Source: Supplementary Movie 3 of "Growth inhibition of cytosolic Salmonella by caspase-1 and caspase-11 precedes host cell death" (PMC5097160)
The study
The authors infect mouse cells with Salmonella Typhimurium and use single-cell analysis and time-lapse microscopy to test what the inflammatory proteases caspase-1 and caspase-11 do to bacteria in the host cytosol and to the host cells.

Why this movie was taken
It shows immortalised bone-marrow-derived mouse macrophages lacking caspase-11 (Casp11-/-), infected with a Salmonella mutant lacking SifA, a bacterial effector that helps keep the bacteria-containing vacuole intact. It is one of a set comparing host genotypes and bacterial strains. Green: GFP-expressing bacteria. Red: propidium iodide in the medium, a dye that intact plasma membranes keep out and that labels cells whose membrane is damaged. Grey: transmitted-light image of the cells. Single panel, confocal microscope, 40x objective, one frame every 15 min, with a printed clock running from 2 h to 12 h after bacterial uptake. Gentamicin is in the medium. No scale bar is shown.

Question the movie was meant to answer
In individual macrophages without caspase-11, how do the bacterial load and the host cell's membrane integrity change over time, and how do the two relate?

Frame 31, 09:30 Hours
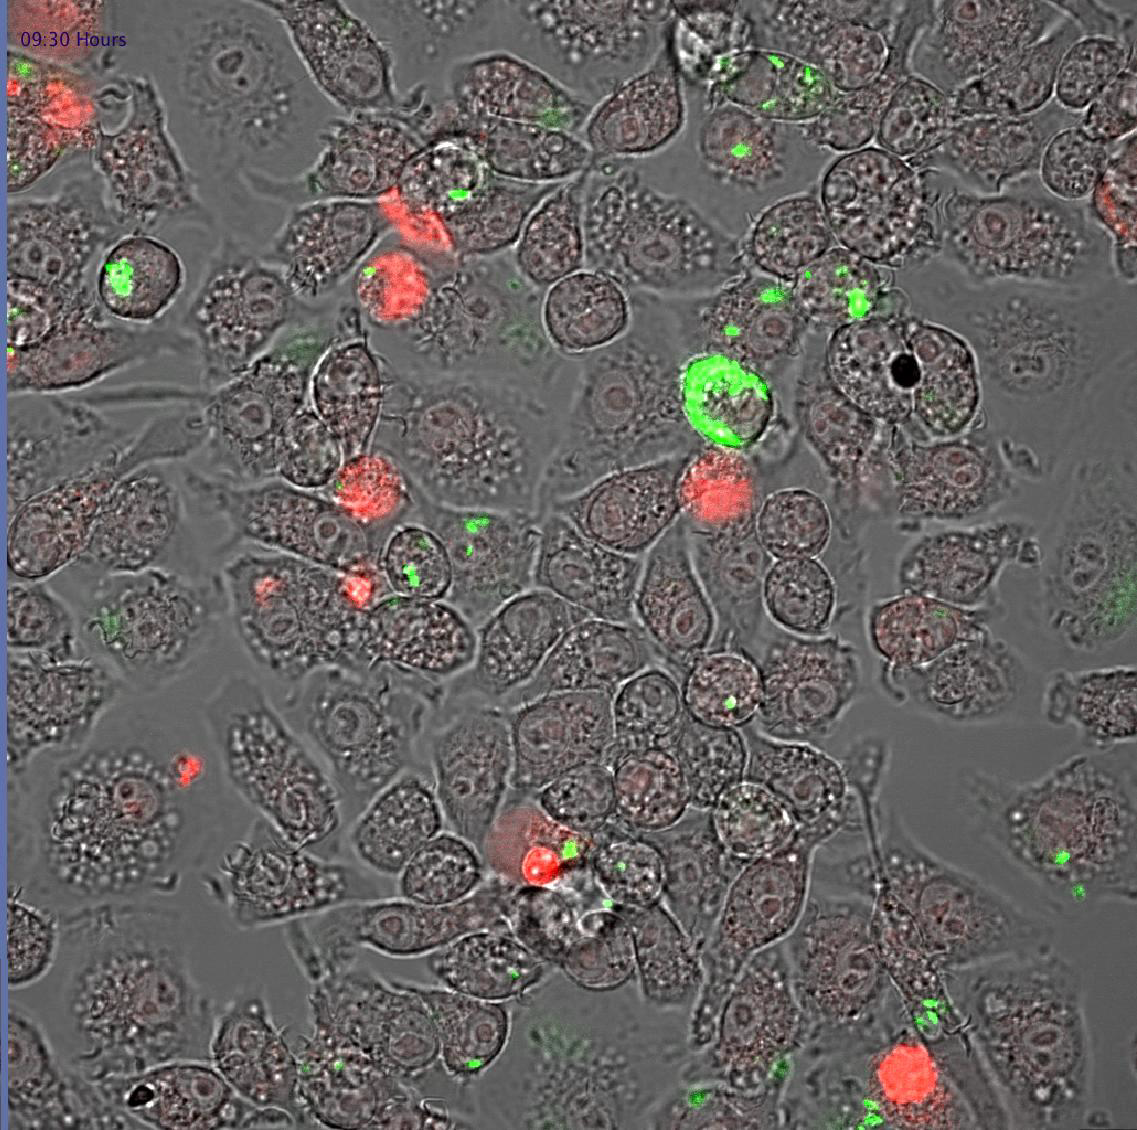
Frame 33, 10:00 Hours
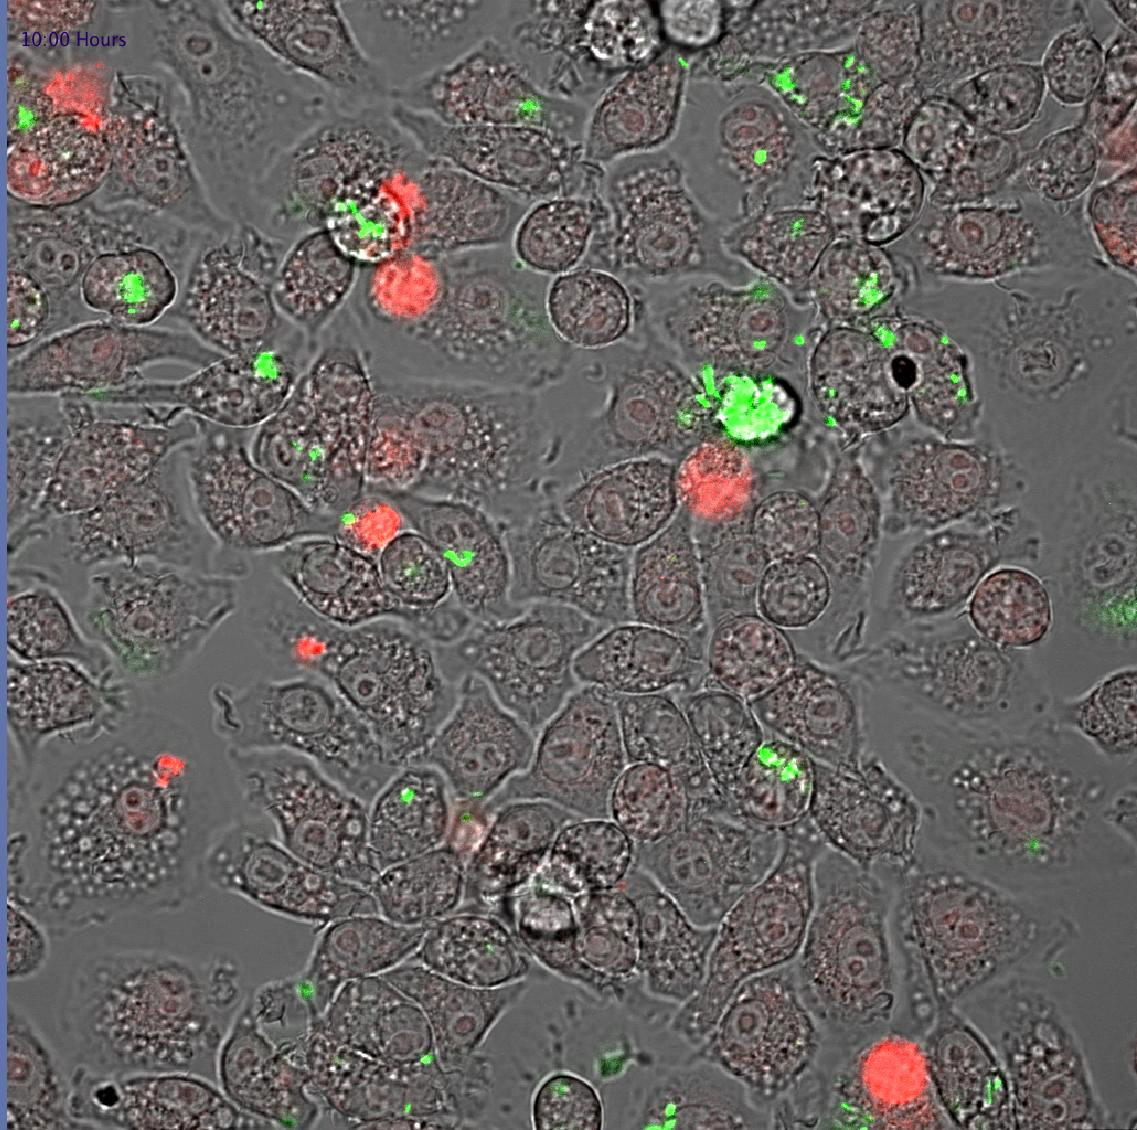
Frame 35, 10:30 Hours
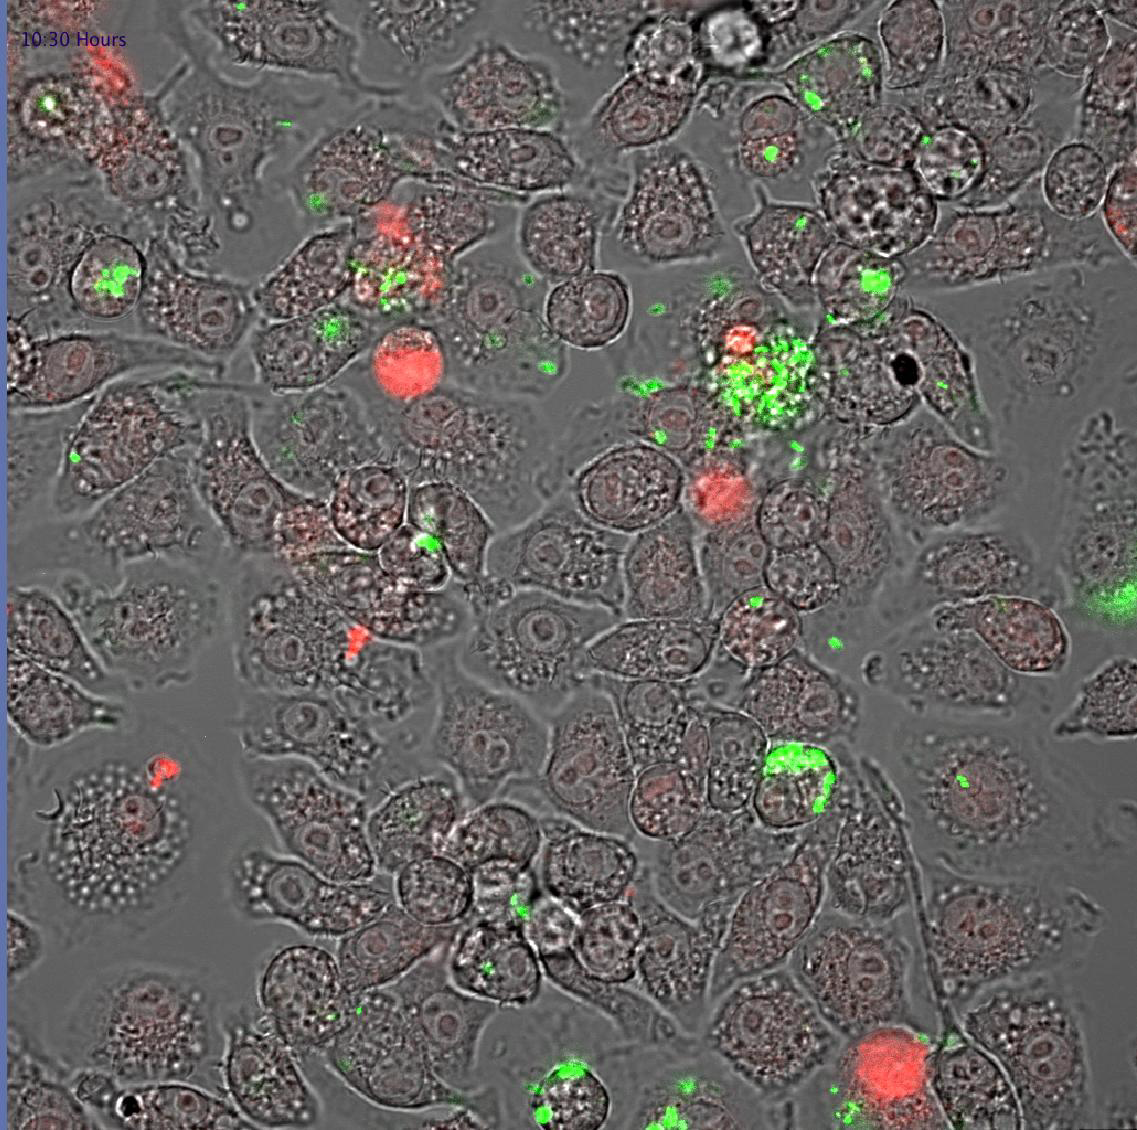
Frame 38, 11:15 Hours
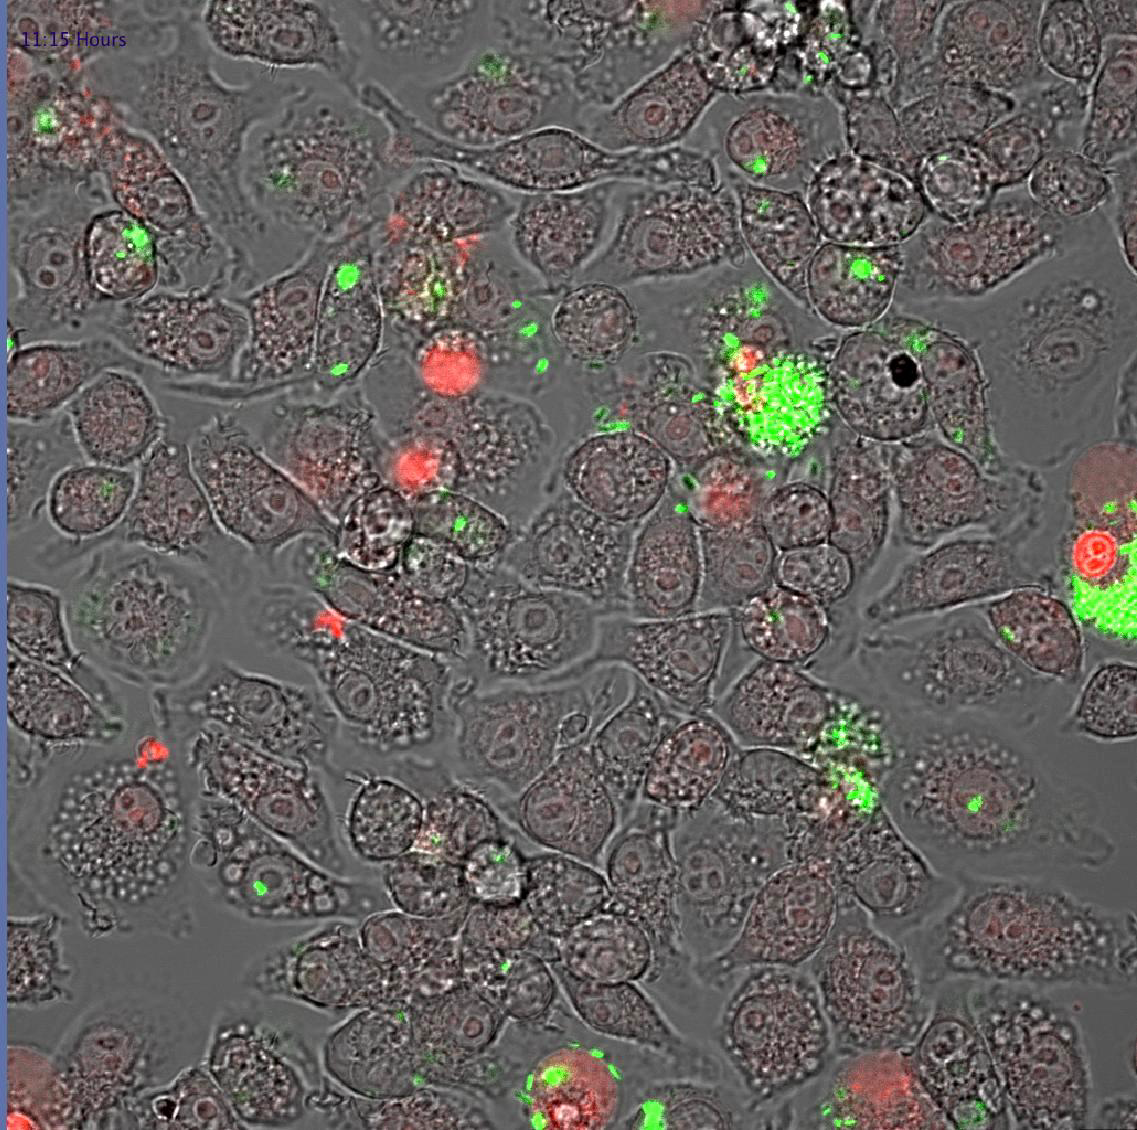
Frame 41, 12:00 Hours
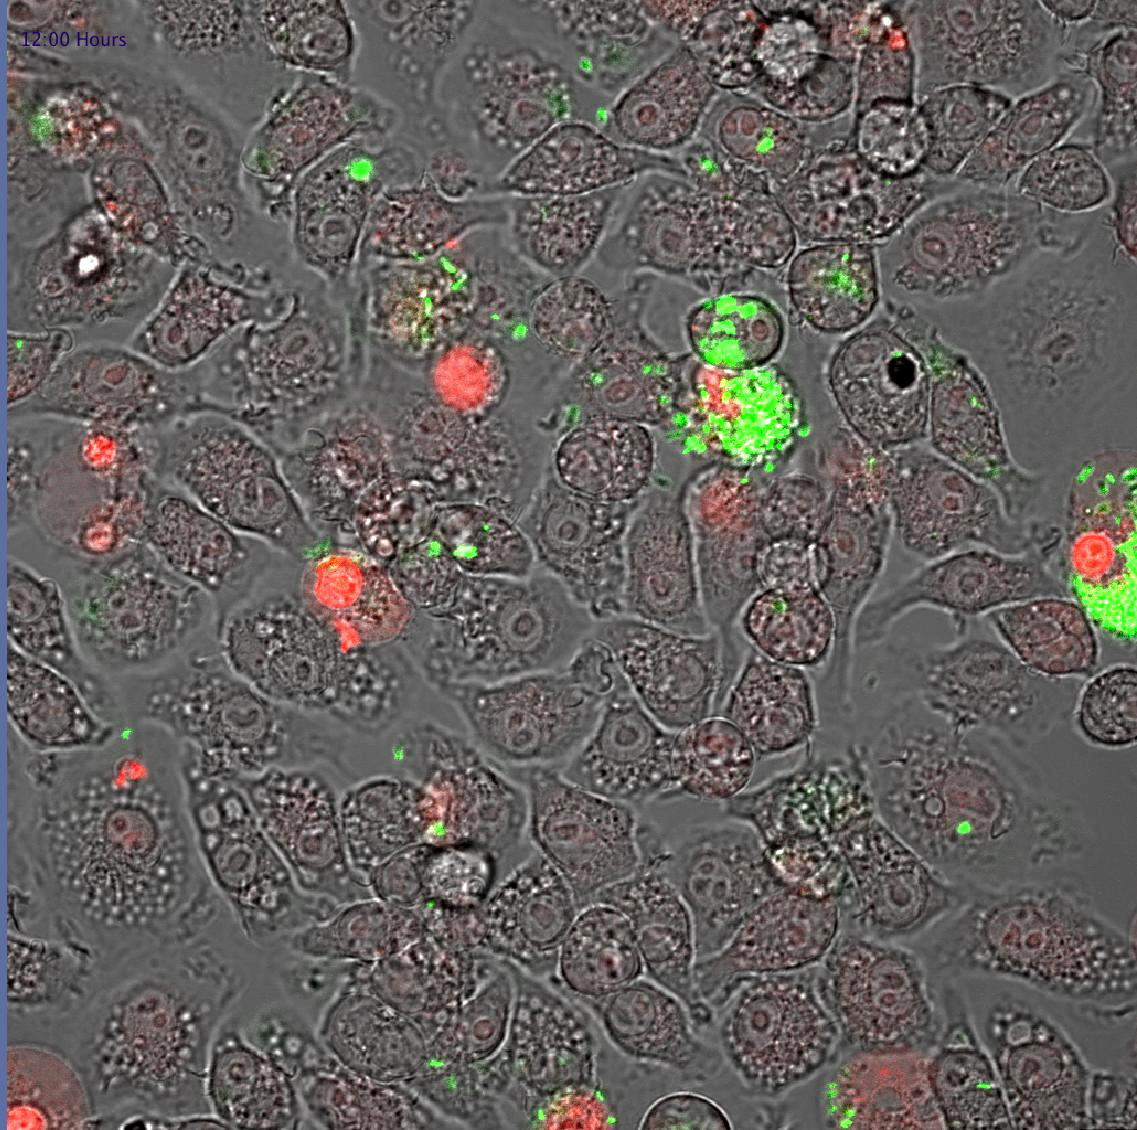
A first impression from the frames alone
Both cells of a fresh probable sister pair become permeable together, with one balloon between them. One large rounded macrophage at 11:00 is replaced by two smaller round cells at 11:15, with GFP visible in only one. By 11:30 two small propidium iodide-positive nuclei flank a single dye-filled balloon, still there at 12:00. Independent lysis of two lightly infected cells in the same 15 min is unlikely. Inference: they were still joined by a cytoplasmic bridge, so pores or an active inflammasome in one emptied both, or they inherited the same trigger. Division would then spread death to a sister that carries no visible bacteria.

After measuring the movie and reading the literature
Two newborn sister macrophages lysed together, once
In one of four macrophage divisions followed in this infected culture, both daughters lost membrane integrity in the same 15 minutes right after dividing although only one visibly carried bacteria; the other three pairs stayed intact, and why this pair died together is untested.

The event is real but single: of four macrophage divisions followed in this movie, one ended with both daughters permeable at once. The mechanism could not be tested, and the small control available speaks against a general rule.

A macrophage at the left edge, holding a small GFP focus for over an hour, rounds up and has no visible nucleus at 11:00. At 11:15 two outlined cells stand in its place, with a dim GFP focus in the lower one only. At 11:30 both have taken up dye, with a dye-filled balloon between them that is faint by 12:00. Red excess is 14.7 in both daughters at 11:15, as in the intact mother, then 70 and 36, rising to 111 and 56. The lower nucleus is a clear red spot only at the end. The nuclei end at 27.5 and 28.3 px, at or below the smallest of six other lysed nuclei. That they are sisters is close to certain. That the upper one is free of bacteria is not: this is one optical plane, and the mother's focus also vanished at 11:00.

Coincidence is a poor but not dead explanation: a named cell lyses in a given late interval with a chance below 1%, on hand-judged events and an estimated cell count, and the pair was picked after the fact. A shared cause is more likely in this pair. A cytoplasmic bridge is plausible, because sisters this young normally still share one (established knowledge). Against it, the daughter without visible GFP stains more strongly, the balloon joins mainly the lower cell, and no bridge is seen. A trigger set in the mother and inherited by both fits as well. External spread is weaker, since the third cell touching the lower sister stays intact.

Division does not generally doom a sister here. Two other mothers passed visible bacteria to one daughter only, and both pairs survived as followed, one of them apparently to the end of the movie; a pair without GFP also survived. None of these pairs had a lysing member, so they do not test whether a bridge passes death on. No second joint lysis appeared in three other movies, where divisions were not counted.

The source paper does not discuss host division; it stresses non-synchronous lysis and scores cells singly. In the nearest paper opened, yeast-free daughters of Cryptococcus-laden macrophages did not lyse; linked sister death times are known in drug-treated leukaemia cells. What remains new is one pair. Fast imaging with midbody and ASC reporters would decide it.

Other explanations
1. Coincidence, about 10%. For: 15-min sampling, many deaths, pair chosen after the fact. Against: about 12 hand-judged fresh lyses over 40 intervals and an estimated 110 cells give about 0.3% per cell per interval, 0.7% late. Inputs are estimates and local clustering would raise it.
2. Spread from the first-dying sister through the outside, about 10%. For: reported gasdermin-pore transfer by vesicles. Against: the third cell touching the lower daughter stays PI-negative to frame 41; under 15 min is fast.
3. Binucleate or unrelated cells, about 3%. Against: one tracked mother, two outlined cells at frame 38. Regression of the furrow between 38 and 39 is not excluded and would be a form of (a).
4. Display, focus or splice artefact, about 2%. Against: frame-to-frame difference flat at 27-28, staining lasts three frames and rises.
5. Imaging stress on dividing cells: falls within (b); three other pairs survived the same imaging.

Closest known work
Nearest, opened: PMC2535564, dividing macrophage-like cells with Cryptococcus, daughters followed for survival, lysis, extrusion or fusion. Same: cargo often goes to one daughter and fates are scored. Differs: lysis uncommon; when all yeast went to one daughter, the yeast-free daughter lysed in 0% in every group. It also saw rare sister fusion. One-sided inheritance of microbes is therefore known; what is left as new is one pair lysing together with GFP visible in one.
PMC6303304 (opened): sister leukaemia cells' time to death strongly correlated under vincristine. Same: linked sister death. Differs: apoptosis, drug, hours not minutes after birth.
PMC12916272 (opened): commentary on gasdermin pores carried by vesicles to bystanders. Differs: no sisters, external route.
PMC6174351, PMC9669650 (abstract openings only): intercellular bridges; no lysis.
PMC6848270 (keyword read): no passage on sisters found.

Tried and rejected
New PI-positive blobs listed in all four movies (77, 16, 39, 152 raw hits; the last list was cut off in the print) and the larger ones viewed as strips. Most are moving debris or corpses coming into focus, so raw counts are not lysis rates. The screen finds the known case, but the lower sister only at frame 41, so dim pairs may be missed. No second pair round one balloon.
Control divisions: three found in the main movie, all pairs survived while followed. They were chosen because visible, not by full tracking.
Nuclear size as a sister marker: supportive but overlaps.
Evidence against the bridge reading: the brighter daughter is the one without GFP; no bridge seen; balloon continuous mainly with the lower cell; balloon faint by 12:00.
Not possible: bridge test, order of lysis, inflammasome state.

